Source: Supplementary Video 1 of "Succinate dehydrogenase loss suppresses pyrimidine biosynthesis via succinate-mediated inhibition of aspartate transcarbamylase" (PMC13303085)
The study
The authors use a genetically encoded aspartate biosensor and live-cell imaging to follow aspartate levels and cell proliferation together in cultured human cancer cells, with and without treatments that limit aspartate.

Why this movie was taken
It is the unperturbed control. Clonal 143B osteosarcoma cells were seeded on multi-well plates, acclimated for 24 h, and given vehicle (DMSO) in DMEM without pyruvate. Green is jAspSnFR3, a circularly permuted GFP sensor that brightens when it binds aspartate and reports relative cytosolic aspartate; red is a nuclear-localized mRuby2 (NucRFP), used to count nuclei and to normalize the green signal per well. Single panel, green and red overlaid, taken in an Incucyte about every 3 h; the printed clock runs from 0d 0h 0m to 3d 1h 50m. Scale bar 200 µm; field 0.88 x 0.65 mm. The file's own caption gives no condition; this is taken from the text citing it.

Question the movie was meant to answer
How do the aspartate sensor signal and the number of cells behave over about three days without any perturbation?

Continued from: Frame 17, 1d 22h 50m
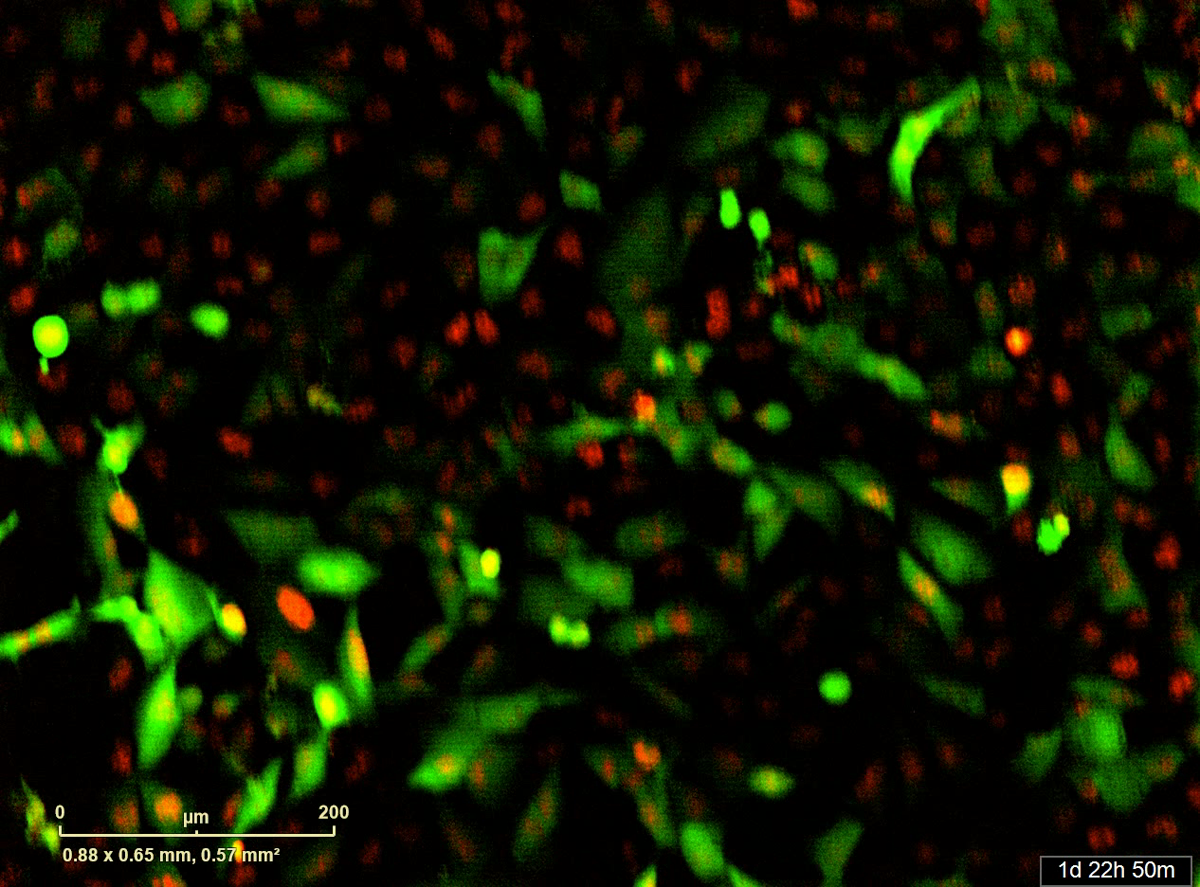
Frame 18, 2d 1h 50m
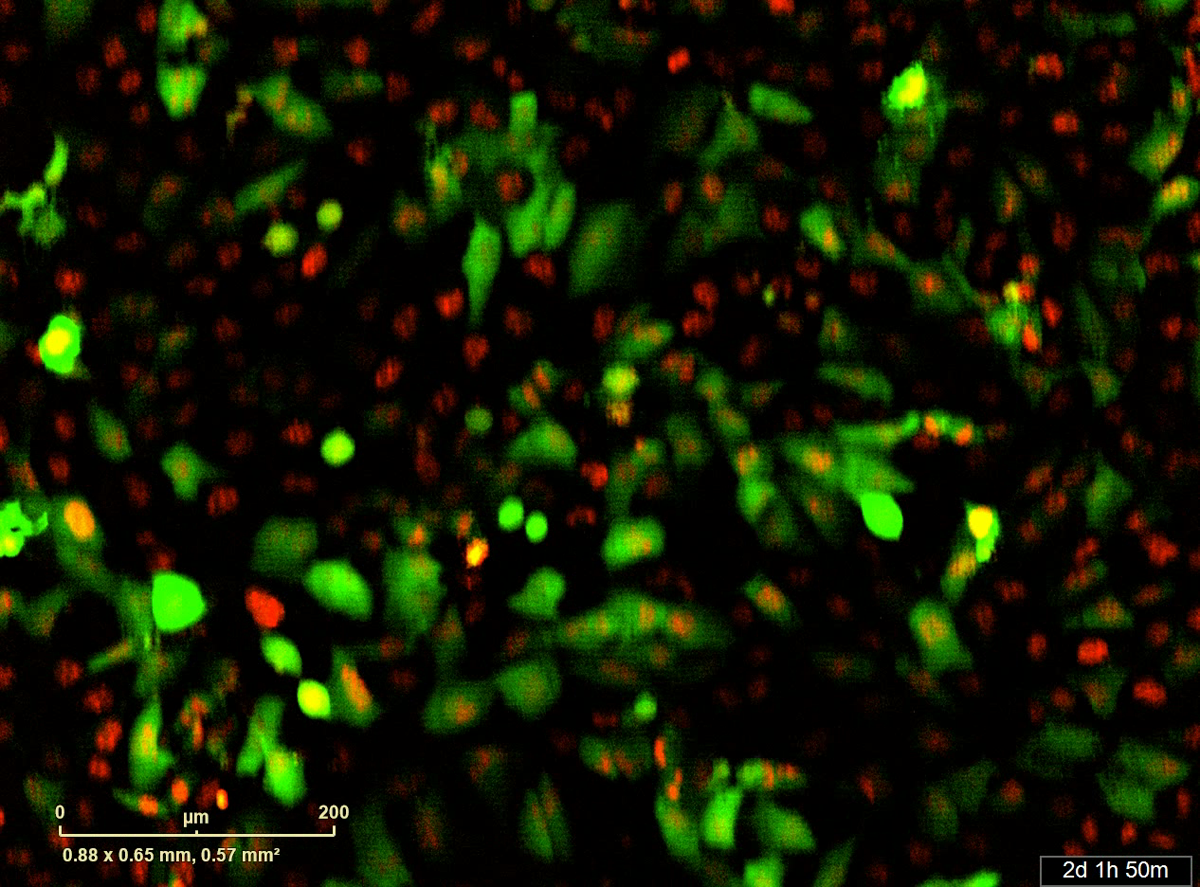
The 143B population keeps cycling cells through rounding and division while jAspSnFR3 stays visible across many spread cells. I count roughly 400 to 460 NucRFP nuclei. Sensor relative to nuclei is now only a little over half its starting value, yet the lit cells themselves are no dimmer; instead, just over half of the nuclei have no visible sensor. This looks more like sensor-dim cells making up a larger share than like aspartate running out everywhere, but lower aspartate in some cells remains possible.

At lower left, a broad, spread sensor-filled cell seems to have contracted into a smooth, very bright body. Its nucleus is no longer distinct, which fits mitotic entry, when envelope breakdown disperses NucRFP, although the intense sensor signal could hide a nucleus. A smooth lemon-shaped cell right of center looks similar. Rounding concentrates sensor along the light path, so neither brightening shows an aspartate rise.

Two tip-to-tip cells at lower left carry unequal NucRFP, so they may be neighbours rather than sisters.

Losses continue: at the far left, sensor-bright cells appear ragged and lobed, probably dying, and at upper right the elongated cell is gone, with a compact, rough-edged body nearby that may be the same cell contracting.

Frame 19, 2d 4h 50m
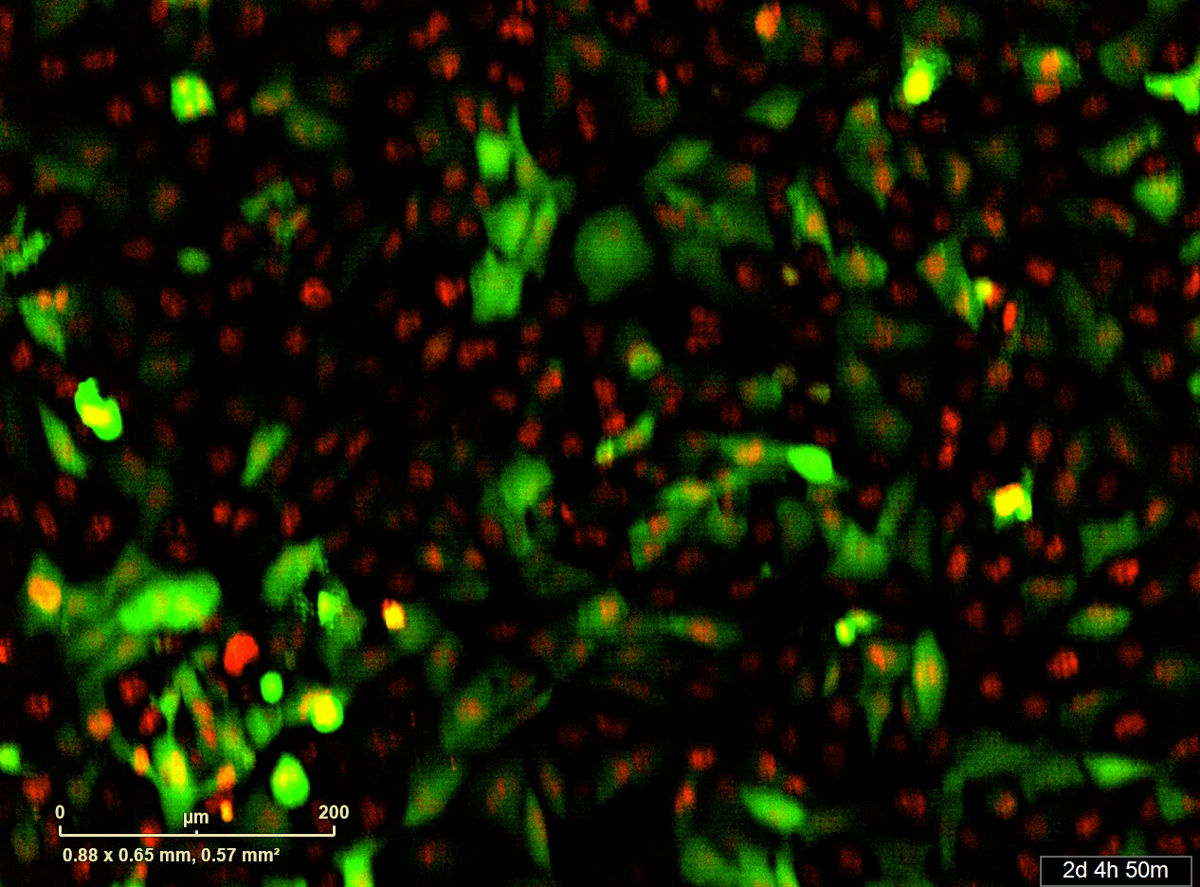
The 143B culture still divides with jAspSnFR3 lit across many spread cells, so aspartate supply shows no general failure even as the layer grows denser. I count roughly 420 to 480 NucRFP nuclei, within error of the last frame, and sensor relative to nuclei stays near half its starting value. The very bright, smooth body at lower left has been replaced by an elongated, flatter sensor-filled body with two faint NucRFP patches. That supports my mitosis reading: daughters probably reformed nuclear envelopes, reimported NucRFP and began spreading side by side, although one binucleate cell is possible. Its softer glow fits flattening rather than aspartate loss.

The lemon-shaped cell is no longer at its site. A similar bright body lies up and to its left, so its fate is unclear.

The tip-to-tip pair has probably separated into a small, sensor-bright oval and a rounded NucRFP-rich cell, leaving their kinship unproven. Nearby, sensor-bright material looks speckled and fragmented, probably from a dying cell: scattered turnover within continued growth. At far left, a rounded, sensor-bright cell becomes lobed around one elongated NucRFP body, which could be division or blebbing.

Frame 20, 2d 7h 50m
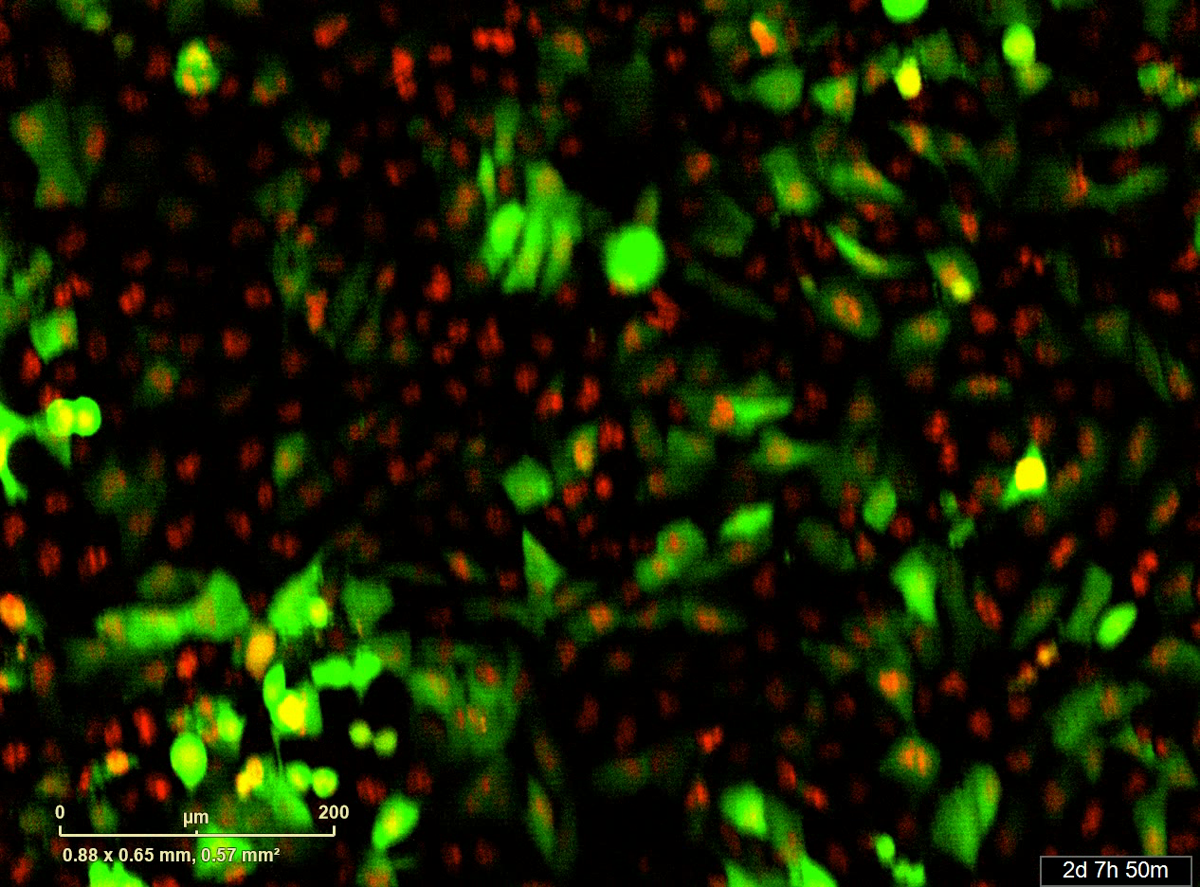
The 143B cells are still dividing in a crowded layer while jAspSnFR3 stays bright in many of them, so aspartate supply shows no sign of collapse. I count roughly 440 to 500 NucRFP nuclei, within error of the last frame. The lobed cell at far left has become two smooth, touching spheres, each with its own NucRFP, which favours late cytokinesis over blebbing. At lower left, an egg-shaped cell has probably become one of two new small doublets, though the small doublets could include dying fragments. Nearby, a spread cell has probably rounded into a teardrop with a short tail. The rounded NucRFP-rich cell there is still round 3 h on and bright in both reporters.

A cell that showed one large, intense nucleus and little sensor now appears as a smooth oval with NucRFP spread through it, as expected when the nuclear envelope breaks down in mitosis.

At upper center, a broad, flat cell contracts into a bright sphere, probably entering mitosis; rounding thickens it, so its brightening does not show an aspartate rise. The elongated body with two NucRFP patches now adjoins a spread, nucleated cell, fitting re-spreading daughters, though a neighbour may have joined it.

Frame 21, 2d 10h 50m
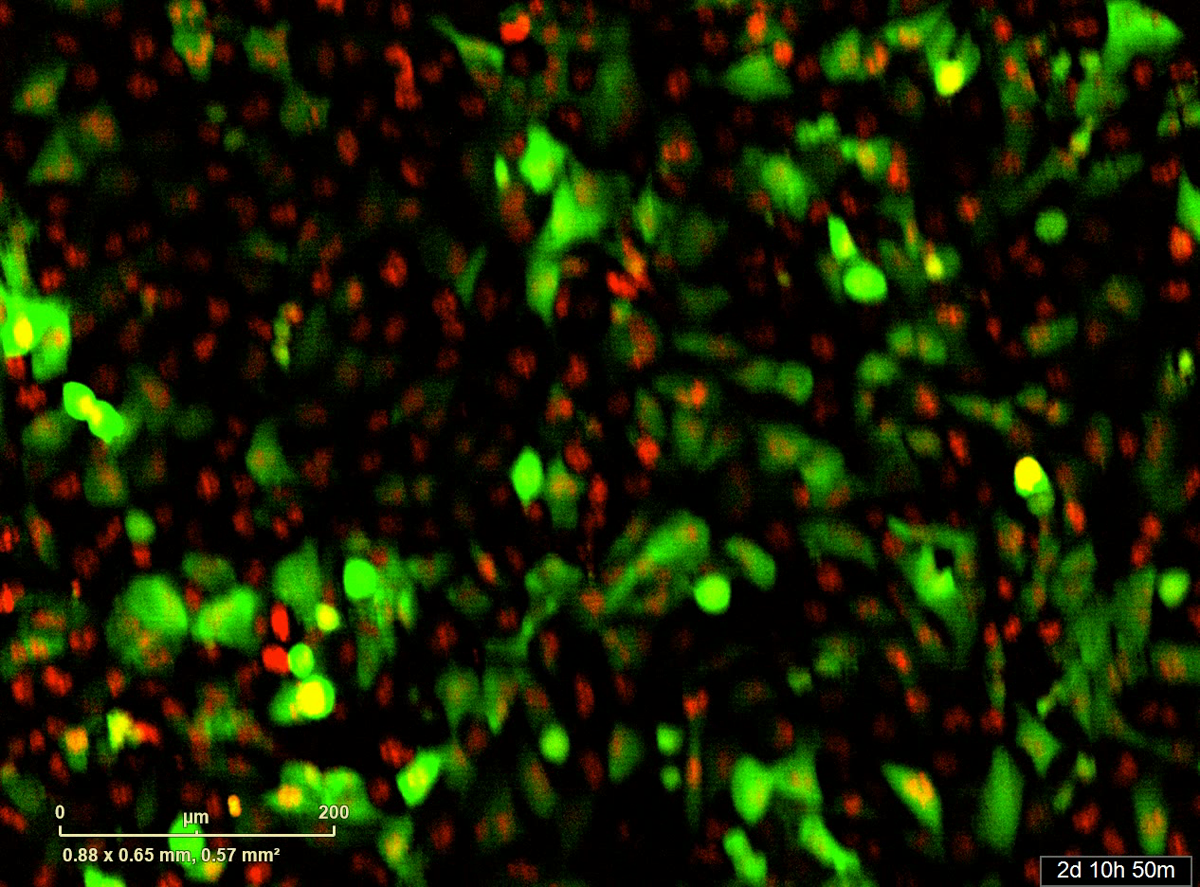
The 143B cells keep completing divisions in the crowded layer while jAspSnFR3 stays bright in many of them, so cytosolic aspartate supply shows no collapse. I count roughly 490 to 540 NucRFP nuclei. The touching spheres at far left have become tapered bodies joined at a waist, each with NucRFP near the junction, consistent with daughters re-adhering before they have fully parted.

At lower left, the oval cell with NucRFP mixed through it gives way to two compact, intense NucRFP nuclei. This is probably one division followed through: at 2d 4h 50m the cell there had one large, equally intense nucleus and little sensor, and the two new nuclei match it in both, their envelopes reformed and NucRFP reimported.

The upper-center sphere is gone without identifiable daughters, so division is unproven. The small lower-left doublets have also gone from their sites, through re-spreading, migration or detachment. New smooth, bright spheres at lower left and right of center are probably rounding for mitosis, their glow partly reflecting thickness.

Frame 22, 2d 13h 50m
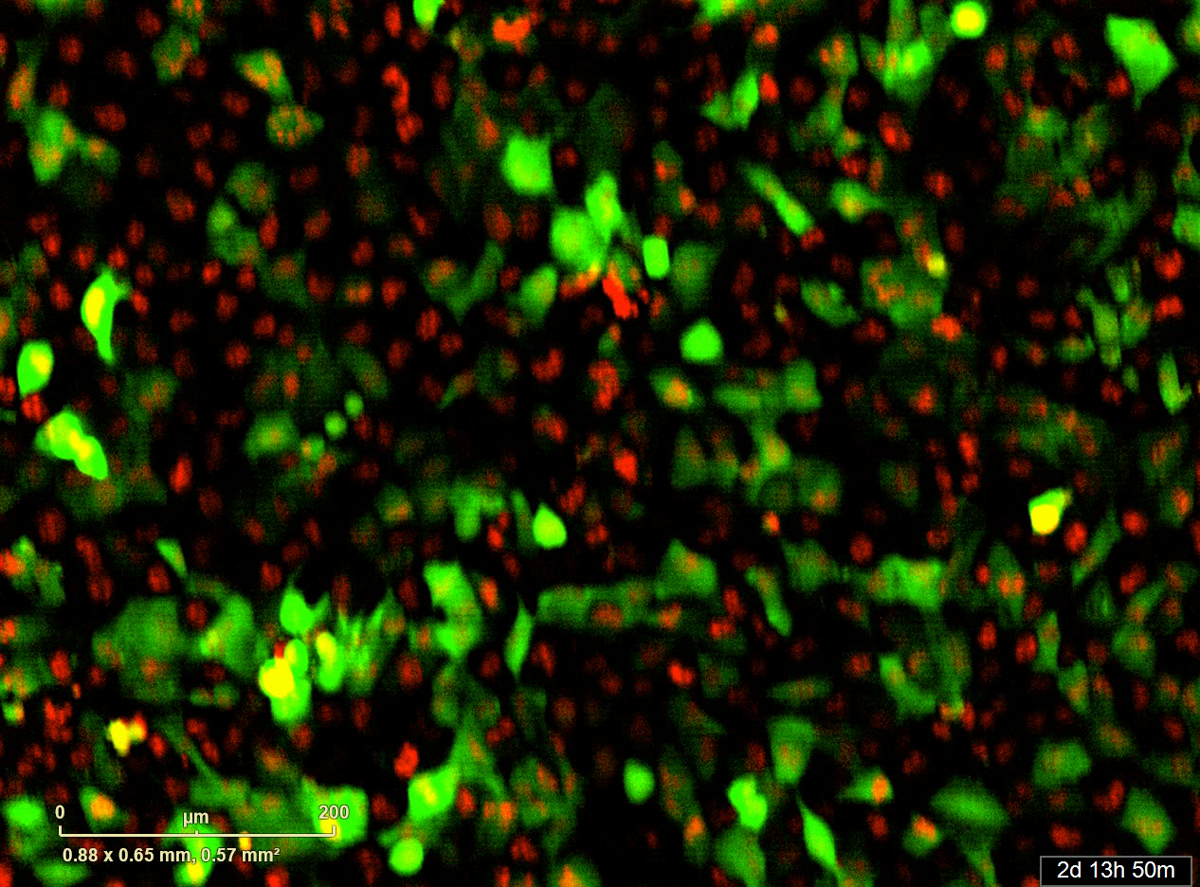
The 143B layer keeps crowding while jAspSnFR3 stays bright in many cells, so aspartate supply still shows no general failure. I count roughly 570 to 630 NucRFP nuclei. The far-left doublet remains joined at its waist 3 h on, now broader and less tapered, so its daughters are probably flattening but slow to part.

Just above, a broad sensor-bright group has given way to an oval cell and a tailed, polarized cell, each with strong NucRFP. They probably separated by migration, though a division is possible.

At lower left, the smooth sphere is gone and a pointed, sensor-bright cell lies nearby, perhaps re-spread, but no daughter pair is identifiable. Of the two compact NucRFP nuclei there, one is still visible, wedged beside rounded sensor-bright cells; the other may be hidden by them. The sphere right of center has likewise gone. The flatter cell beside its site is probably an oval neighbour already present 3 h earlier, so whether the sphere divided, re-spread or detached is unknown.

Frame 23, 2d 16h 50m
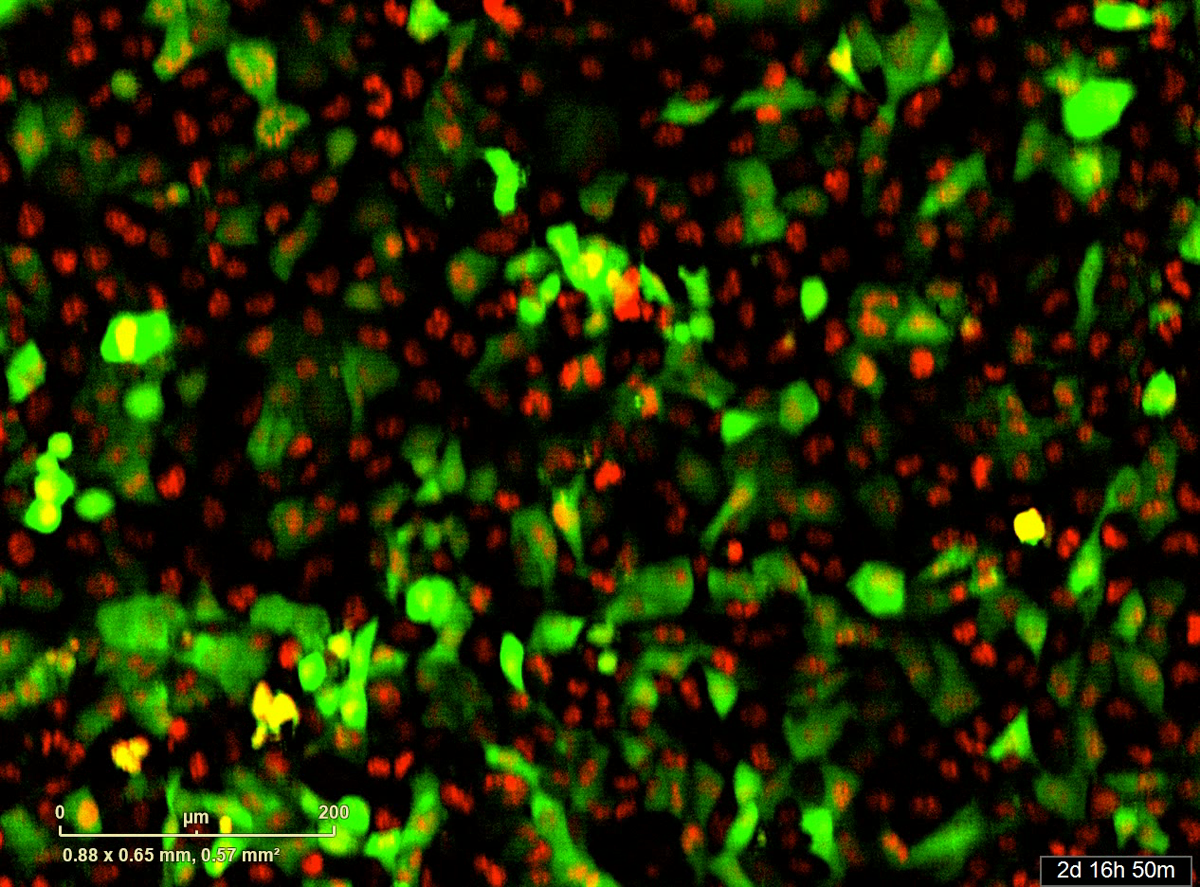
The 143B layer keeps growing while jAspSnFR3 persists in many spread cells, so aspartate supply still shows no general failure. I count roughly 620 to 680 NucRFP nuclei, and sensor relative to nuclei is steady at a little over half the starting value.

Losses are more conspicuous this interval. At lower left, a cell bright in both reporters that had stayed rounded since about 2d 4h 50m has probably collapsed into a ragged body with the reporters overlapping throughout. Such long rounding fits a stalled mitosis or a cell already failing. A teardrop cell at right shrinks to a compact spot where the reporters also coincide. Both fit death with loss of nuclear compartmentalization, although saturated signal can mimic mixing. Because surrounding cells remain lit, this looks more like local turnover than aspartate starvation.

The far-left doublet has probably become a beaded chain with NucRFP in its two largest lobes and a separate oval beside it. The daughters may be blebbing, or neighbours may have joined them.

At lower left, a curved spread cell gives way to a rounded, two-lobed body, possibly dividing; its brightness partly reflects thickness.

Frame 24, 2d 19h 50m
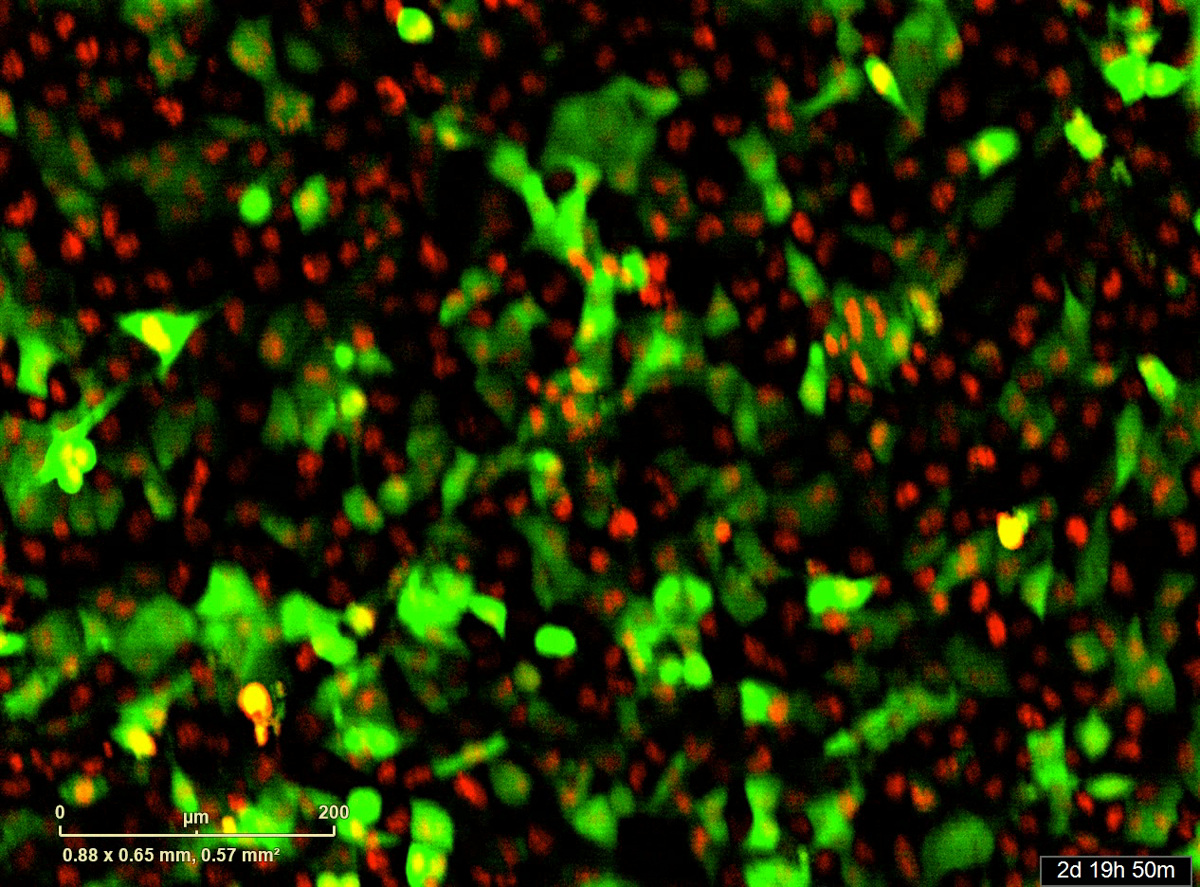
The 143B cells keep remodelling their attachments in a crowded layer, and jAspSnFR3 persists across many of them, so aspartate supply still shows no general failure. I count roughly 620 to 680 NucRFP nuclei, within error of the last frame, and the lit area keeps widening.

The far-left beaded chain has probably become a star-shaped, sensor-bright body with a long protrusion and several clustered NucRFP lobes. Renewed adhesion argues against blebbing death, but the body could be one multinucleate cell or several touching cells. Just above, the blocky cell is now a three-pointed cell around an elongated nucleus, probably pulled taut by actomyosin between adhesions. Rounded cells in the central cluster give way to branched, spread ones, and the two-lobed lower-left body broadens without identifiable daughters, leaving its division unproven.

The ragged lower-left body contracts into a compact core with a tail and fragments, NucRFP now prominent relative to sensor. This supports death; its altered reporter ratio probably reflects cell damage and should not be read as aspartate loss.

